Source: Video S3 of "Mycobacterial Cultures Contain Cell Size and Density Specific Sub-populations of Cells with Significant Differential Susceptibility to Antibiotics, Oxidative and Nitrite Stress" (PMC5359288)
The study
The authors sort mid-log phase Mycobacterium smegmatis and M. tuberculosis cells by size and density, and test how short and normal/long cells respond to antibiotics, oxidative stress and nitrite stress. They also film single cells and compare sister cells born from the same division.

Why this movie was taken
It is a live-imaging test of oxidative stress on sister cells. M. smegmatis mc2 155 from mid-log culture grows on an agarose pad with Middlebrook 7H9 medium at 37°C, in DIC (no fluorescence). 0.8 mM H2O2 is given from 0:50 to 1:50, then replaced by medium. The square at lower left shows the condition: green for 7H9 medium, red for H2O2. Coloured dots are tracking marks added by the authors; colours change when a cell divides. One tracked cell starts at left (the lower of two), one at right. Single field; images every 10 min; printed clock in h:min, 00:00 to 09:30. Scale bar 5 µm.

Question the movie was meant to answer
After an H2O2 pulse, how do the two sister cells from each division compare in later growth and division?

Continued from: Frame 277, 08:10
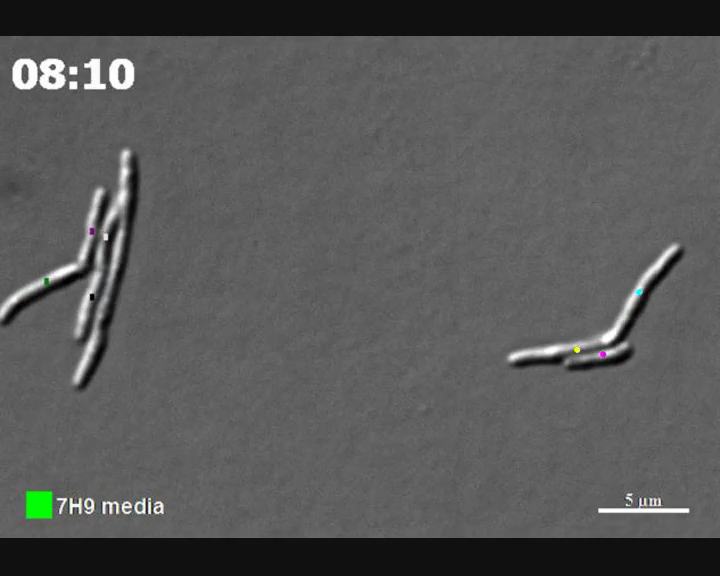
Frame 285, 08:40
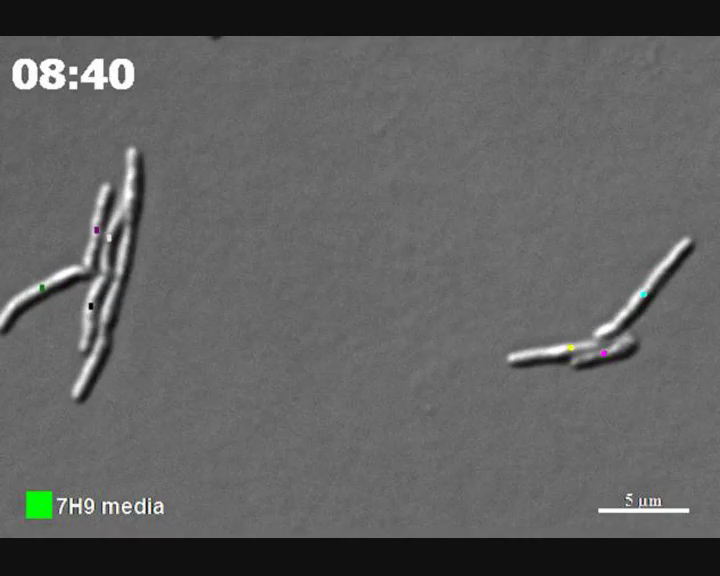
The recovered lineages keep building wall, and their growing cells now slide past one another. The right leader's daughter away from the laggard gains about 0.6–0.8 µm, to about 7.4 µm, near the three-hour pace. Its inner end now overlaps its sister, whose own inner end probably extends between it and the laggard. The outer-wall tether has therefore probably broken. New-pole extension would fit, but sliding and straightening could also carry these ends inward.

The left laggard's daughters now show an offset at their junction, with the lower one bowing outward, which strengthens the earlier division score. Together they gain about 0.8 µm, mostly at the free lower end, still near the three-hour pace. The left leader's shorter daughter gains about 0.5 µm; the longer one reaches the field edge and is no longer measurable.

The untracked rod gains about 0.9–1 µm and develops a notch near mid-length, perhaps septation or separation at last. The right laggard neither lengthens nor moves relative to the field, so its viability stays unresolved.

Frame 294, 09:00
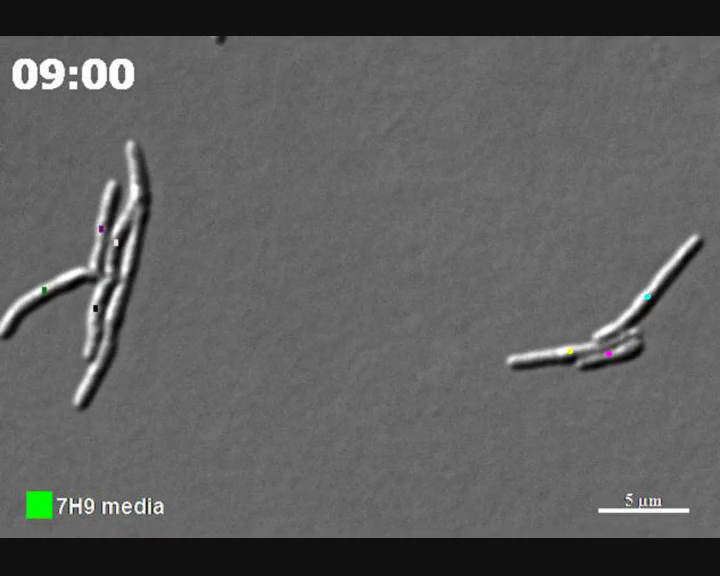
The long untracked rod now probably separates its upper end as a daughter of about 3 µm. At 08:40 that segment continued almost straight, but by 09:00 it bends about 25–30° away from the rest, at a sharp hinge, like a V-snap restrained by neighbours. The left laggard's upper daughter abuts the same spot and could instead be buckling the rod, and their overlap hides the exact ends. The mid-length notch at 08:40 persists without a hinge. Wall growth continues meanwhile, adding roughly 0.9 µm overall, which would fit a chain of septated cells that part late.

The right leader's daughter away from the laggard gains about 0.8 µm, to roughly 8.2 µm, and spreads at both ends, the inner one sliding further over its sister. Sliding of a rigid rod cannot move both ends outward, so the cell itself lengthened, probably by growth at both poles, though the exact share is uncertain. Its sister's inner end now emerges more clearly beside the laggard.

Both daughter families on the left lengthen slightly. The right laggard stays at constant length and nearly in place relative to the field, so its arrest persists and its viability remains unresolved.

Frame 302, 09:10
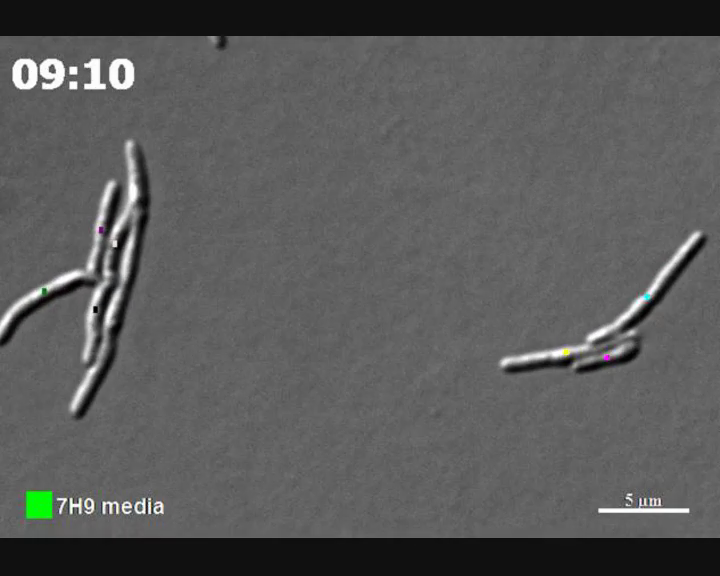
The recovered cells keep elongating, and the right leader's daughter away from the laggard again spreads at both ends. Its free end advances about 0.35 µm and its inner end about 0.3 µm further over its sister, bringing it to roughly 8.8 µm. This supports growth at both poles. It is now longer than its mother was at division, yet shows no clear septum; a slight bend near mid-length lies under the tracking mark and cannot be read as one.

Its sister's outer end advances about 0.3 µm while the faint inner end stays nearly in place, so the gain of about 0.3 µm is mostly true elongation, near the three-hour pace. The laggard moves about 0.2 µm with it at constant length, again carried rather than growing.

The untracked rod and its presumed upper daughter hold their hinge angle, which favours a lasting separation but does not exclude a buckle. The rod's lower end advances about 0.4 µm, and the left laggard's two daughters gain about 0.2 µm together.

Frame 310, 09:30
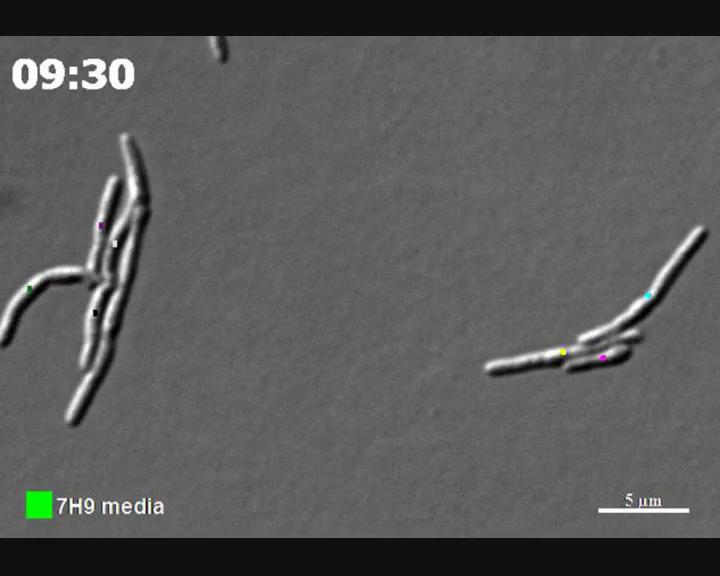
Nearly eight hours after washout, the right family ends with its sharpest contrast: the leader's two daughters keep building wall while the laggard remains arrested. The daughter away from the laggard spreads again at both ends, by about 0.7 µm to roughly 9.4 µm, which supports growth at both poles. Its sister's outer end advances about 0.9 µm while its inner end stays nearly in place, so most of that is true elongation. The laggard is carried about 0.3–0.4 µm without lengthening. It has stayed at about 3.5–3.7 µm since around 04:30, only slightly longer than when the pulse ended, and only longer filming or a viability test could separate dormancy from death.

On the left, the leader's longer daughter arches more strongly, probably buckling as it elongates with its inner end jammed against neighbours. The presumed upper daughter of the untracked rod gains about 0.4 µm, and a sharper cleft at its hinge strengthens the case for separation. The left laggard's lower daughter also extends slightly, so that pair shows delayed recovery rather than lasting arrest.

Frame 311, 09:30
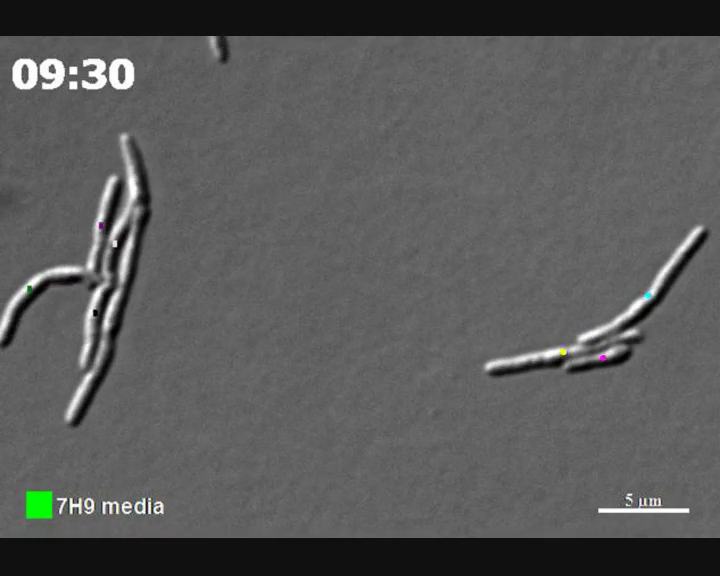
The cells do not change here, because the clock stays at 09:30 and every pole, hinge and contact is in the same place. This is the same time point held as the movie ends, so it cannot show that growth has stopped or that the laggard is dead.

The end state leaves two outcomes from the same pulse. In the left pair, both sisters resumed wall growth and divided, one later than the other. In the right pair, one sister founded a growing family while the other stalled near 3.6 µm with its outline intact.

The right leader's daughters are now roughly 9.2–9.5 µm, past their mother's length at division (8 µm), with no clear septum about 3.7 hours after birth. Division may still lag wall growth in them, or septa may be hidden. Unequal repair or inherited defences could explain the sister differences, but two pairs without an untreated control cannot separate that from ordinary mycobacterial asymmetry.

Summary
*M. smegmatis* builds wall at its poles, then makes a septum and often snaps into sisters of unequal length (known from other work). Here the right cell split between 00:20 and 00:30 into 4.6 and 3 µm sisters, before peroxide. The left cell split between 00:50 and 01:00, early in the pulse, into near-equal sisters of about 3.3–3.5 µm.

Before the pulse the cells grew slowly but measurably, adding about 1.3 µm between them in 50 minutes. Through the rest of the pulse (to 01:50) and until about 02:30 they grew at only about a quarter to a third of that rate, so peroxide probably arrested them. By 04:00 one sister in each pair was clearly elongating; the left laggard followed by about 04:30–05:30.

The right leader divided between 05:30 and 05:50, and the left leader between 06:10 and 06:30. The left laggard lengthened abruptly and was scored as divided at 07:10. The right laggard stalled near 3.6 µm to 09:30, outline intact. Descendants kept elongating, sliding and buckling against each other, while the untracked rod reached over 13 µm by 08:10 before a likely separation at 09:00.

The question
The movie answers partly. Sisters from one division did differ in later growth and division. In the left pair both recovered: the leader was ahead by 04:00 (4.4 against 3.8 µm), the laggard then grew at a similar proportional rate, and it divided 30–60 minutes later (06:30, 07:10). The near-equal sisters thus differed mainly in when growth restarted. In the right pair the longer newborn grew and divided (06:00), and its daughters reached 9.2–9.5 µm by 09:30. The shorter one went only from about 3.2 µm at 02:00 to 3.6 µm by about 04:30, partly within error, then stopped and never divided (compare 02:00, 06:00, 08:10 and 09:30).

The descriptive contrast is clear. Its cause is not: there are two pairs, no untreated control and no viability test here. Companion movies under the same peroxide dose are mixed: one short sister had not divided by 09:21 while its longer sister had (Video S4), but another short sister was scored as divided by 07:20, after its longer sister (Video S5). Later work from the same field reports short cells from asymmetric division as more sensitive to oxidative stress than their sisters (PMC8151439), with higher inherent superoxide in short-cell fractions (PMC6700507), which fits the right pair. The left delay shows that length alone does not set recovery.

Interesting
1. The untracked rod roughly doubled to over 13 µm by 08:10 without visible separation, then hinged near its upper end by 09:00. Peroxide may delay septation, or septated cells may part late. I am sure of the elongation, unsure of the septa. Membrane dye, fluorescent D-amino acids and a labelled nucleoid, with and without peroxide, would distinguish these.

2. The right laggard kept its outline for nearly eight hours after washout, perhaps adding a few tenths of a micrometre before stalling, while its neighbours grew. It could be dormant, lethally damaged or unable to grow even without stress. I am confident of the stall after about 04:30 but not its cause. Longer filming, redox and ATP reporters and viability staining, alongside untreated sisters, would test this.

3. The left mother snapped apart within ten minutes of peroxide starting. Final wall tearing may tolerate oxidation even if earlier cycle steps do not; in other work this snap takes only milliseconds once the septum is made (PMC4999543). The timing is clear, but peroxide's arrival at the cell was not measured, so this is tentative. Staging many cells with FtsZ or Wag31 fusions and a peroxide sensor would show which steps are sensitive.

